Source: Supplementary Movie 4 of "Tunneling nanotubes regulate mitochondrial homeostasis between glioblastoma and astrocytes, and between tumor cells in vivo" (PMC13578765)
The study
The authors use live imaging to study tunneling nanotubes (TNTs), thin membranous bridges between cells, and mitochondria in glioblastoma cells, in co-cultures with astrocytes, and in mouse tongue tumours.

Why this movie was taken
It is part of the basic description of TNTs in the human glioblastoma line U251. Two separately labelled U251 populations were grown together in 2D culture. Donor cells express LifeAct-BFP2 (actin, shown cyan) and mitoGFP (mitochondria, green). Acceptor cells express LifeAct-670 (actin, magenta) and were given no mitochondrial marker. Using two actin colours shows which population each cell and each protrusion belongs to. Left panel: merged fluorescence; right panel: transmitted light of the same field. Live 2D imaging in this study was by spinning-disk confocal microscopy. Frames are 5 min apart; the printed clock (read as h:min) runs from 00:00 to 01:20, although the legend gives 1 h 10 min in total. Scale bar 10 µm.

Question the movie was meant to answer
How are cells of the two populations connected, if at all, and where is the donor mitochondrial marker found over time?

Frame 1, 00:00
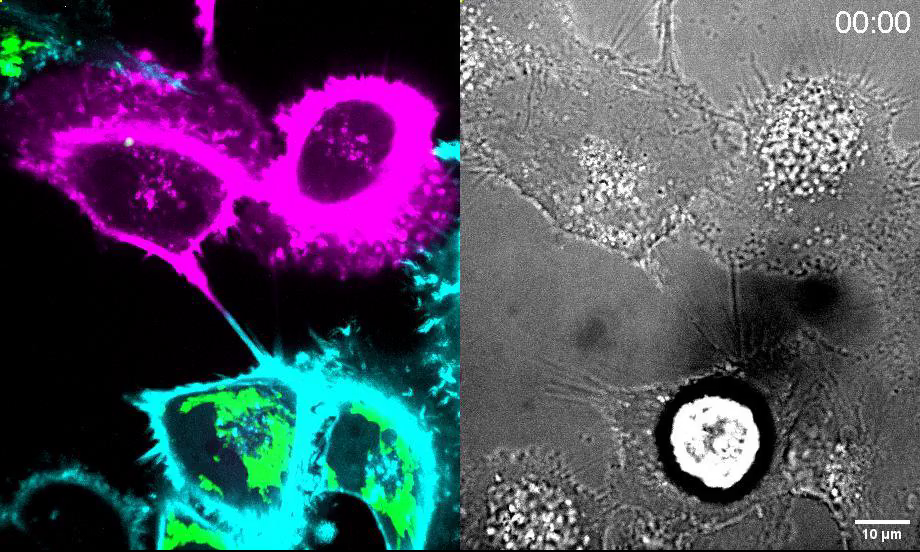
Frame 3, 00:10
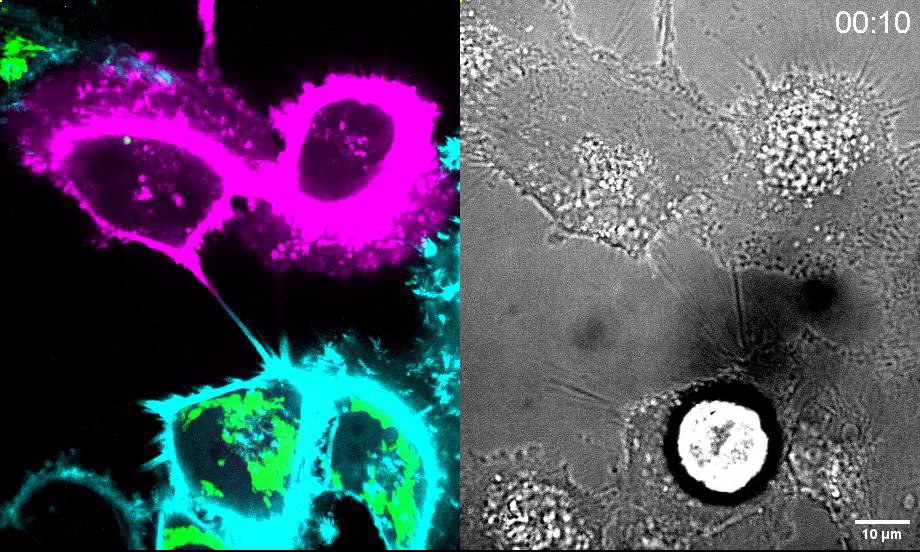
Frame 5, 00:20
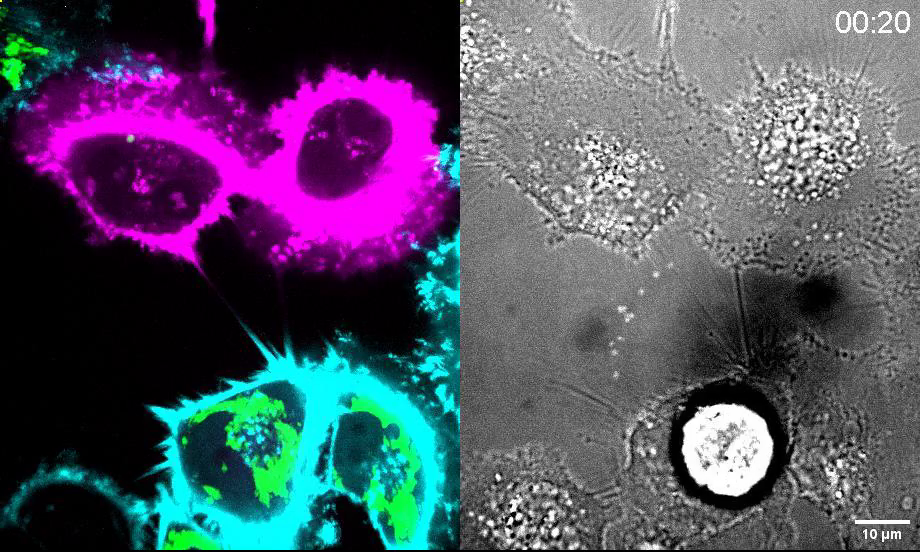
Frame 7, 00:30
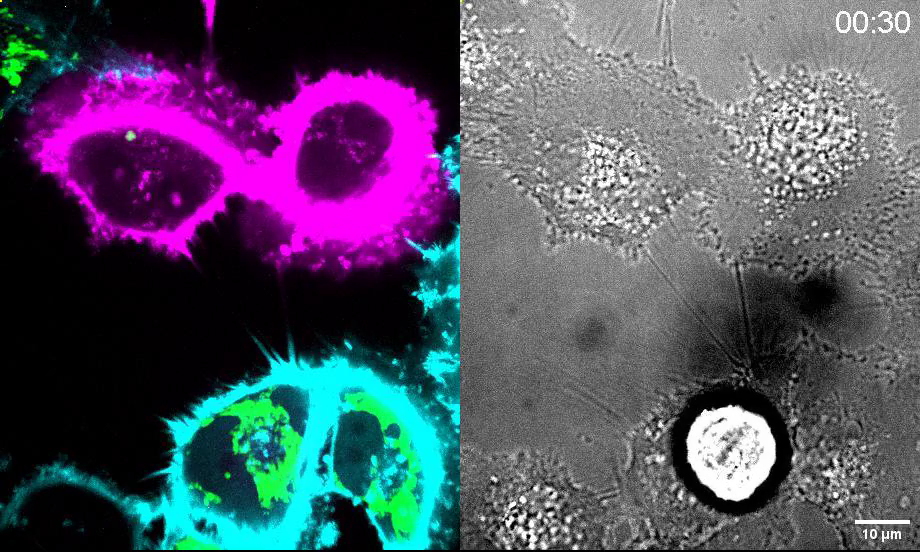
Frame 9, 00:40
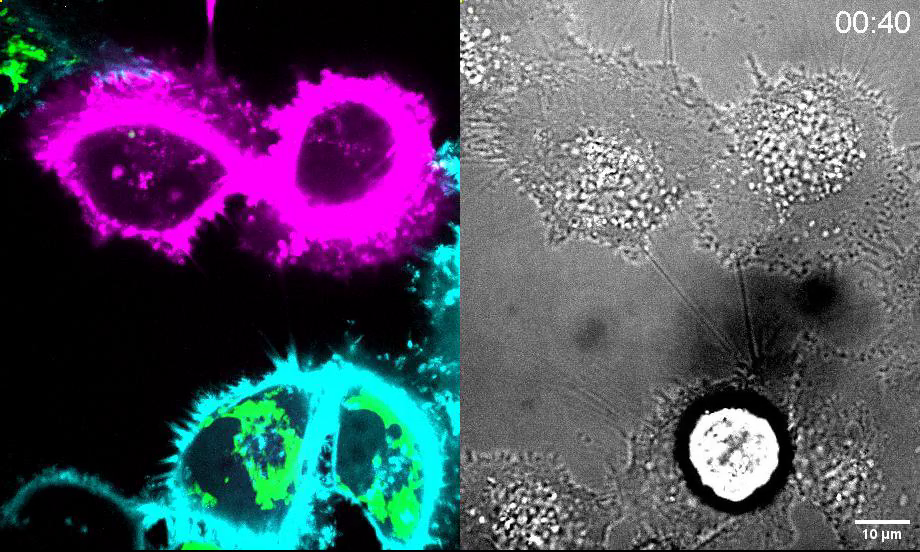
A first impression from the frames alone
A two-actin bridge empties of F-actin from its heterotypic junction toward both cells, while a physical fibre remains. Seen: LifeAct-670 and LifeAct-BFP2 occupy the strand in series at 00:00. The actin-poor stretch then opens in the middle and both signals recede toward their own cells by 00:30-00:40. Transmitted light still shows a straight fibre on the same path. Established: TNTs are usually defined as actin-containing, and retraction fibres can outlast their actin. Inference: actin may be lost first where the two bundles meet, leaving a membrane tether. Such a link would be missed by actin-only scoring and might carry cargo poorly. The same pattern could come from a strand tilting out of the optical section.

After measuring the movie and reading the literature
Actin drains from bridge while thin fibre remains
In one bridge between two glioblastoma cells, visible actin fades first near the place where the two cells' actin colours meet, while a thin fibre stays visible; most of the fading looks like real thinning, but its final disappearance coincides with a change of focus or height.

The decisive tests, a membrane dye and z-stacks, are not available, so an actin-free intact tube is not shown. What is seen is one strand.

At the start an actin-filled strand crosses the gap: acceptor LifeAct-670 fills the upper part, donor LifeAct-BFP2 the lower. Over 25 min its middle darkens. Mid-strand red falls from 178 to 9 by 00:20 and to 0 by 00:35; donor green falls from 175 to 31 and then 0. The minimum lies within about 2-5 µm of the former junction, and the two fronts separate at roughly 0.6 and 0.4 µm/min. A straight transmitted-light fibre, aligned within 1 px of the last fluorescence, stays visible along its whole length from 00:25 to 01:20, scoring 14.0-25.7 against at most 3.5 for empty background. The first reader saw this correctly.

Its meaning is less secure. Bleaching, stage motion and large focal drift do not explain the loss. The strand narrows as it dims, as a thinning bundle would. But the fibre's transmitted-light contrast jumps and turns dark at frame 6, just as the last fluorescence vanishes. A fibre that only thinned should not become more conspicuous, so I infer a change of height or focus. Because 95% of the red and 82% of the green had gone before that, I favour real thinning and actin withdrawal, with the final emptying confounded. A weaker parallel line means that a second strand cannot be ruled out.

A special role for the two-colour junction is weakly supported. A link at the top edge, with one actin colour, fades about 70-fold while its fibre persists, and fades first near the acceptor rather than in a middle. In Movie 6 an actin-dark middle widens between same-colour cells, though that channel dims overall, and a mitochondrion crosses the dark stretch. In Movie 3, the only other two-colour movie opened, the link keeps its actin.

The paper uses this movie only to show that TNTs join distinct cells. I found no mention of actin loss in the text read; its figures, including Supplementary Fig. 1, could not be opened. Actin retracting inside a persisting membrane tube is already documented in pulled axonal nanotubes. What remains new is one natural bridge in which two cells' actins recede in opposite directions. The practical lesson, that LifeAct alone can miss a remaining fibre, is useful but modest.

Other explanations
1. Strand leaves the optical section with actin intact: about 0.28 as whole cause, about 0.6 as contributor to the final loss. For: TL reversal at frame 6; the neighbouring vertical fibre is TL-dark (-48) but only weakly red (5-12 levels, mostly 6.5-8 px wide) from frame 1; nuclei look hollow, suggesting a thin section, although Methods say z-stacks were acquired. Against: most loss precedes reversal; narrowing; the donor end is TL-dark while its actin is bright in frames 1-4.
2. The actin strand broke and the TL line is a parallel fibre: about 0.08. For: parallel TL line and several cyan prongs. Against: within-1-px alignment at frame 6.
3. Bleaching or display floor alone: about 0.02. For: floor is clipped. Against: cells keep their signal.
4. Retraction fibre rather than TNT: not separable here; compatible with the best explanation.

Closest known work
Nearest, opened: PMC13578904. LifeAct/actin in membrane nanotubes pulled from axons grows and retracts, with hardly any fluorescence between retraction front and tube tip while the tube persists. Same: actin withdraws and the tube remains. Differs: one-sided pulled tube, neuron, no second cell. Left as new: one natural bridge in which two cells' differently coloured actin recede in opposite directions.
PMC9551289 (opened): HEK TNTs; F-actin growth in TNTs limited at 0.26 µm/min, slower elongation more stable, F-actin and cadherin set strength. No two-colour clearance in the passages read.
PMC10711657 (opened): TNT formation by actin outgrowth; passages returned do not show this loss.
PMC10598779 (opened): GFAP in glioblastoma TNTs (from its abstract); keyword search gave no match. A non-actin core is a possible, untested reason a fibre could outlast actin.
PMC3839779 (filopodial retraction): could not be opened.

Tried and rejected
Frame shift: rejected. Global focal drift: no support from nuclear areas or TL granule texture (acceptor-1 segmentation failed and was discarded). Bleaching: rejected for the main movie, not for Movie 6, where cell blue falls 227 to 94 and blue-positive fraction 0.199 to 0.067. TL line as noise: rejected by the null test, 14.0-25.7 against at most 3.5 in frames 6-17; in frame 5 the null reaches 6.6 because of floating debris, so the fibre (8.1) is barely detected there. First Movie 6 sampling often missed the fibre; replaced by blue excess. "Carries cargo poorly": not supported; in 1 of 1 tracked event in Movie 6 a mitochondrion crosses a stretch with no displayed actin in frames 1-3. Colours of very dim pixels were not used, since compression greys them.

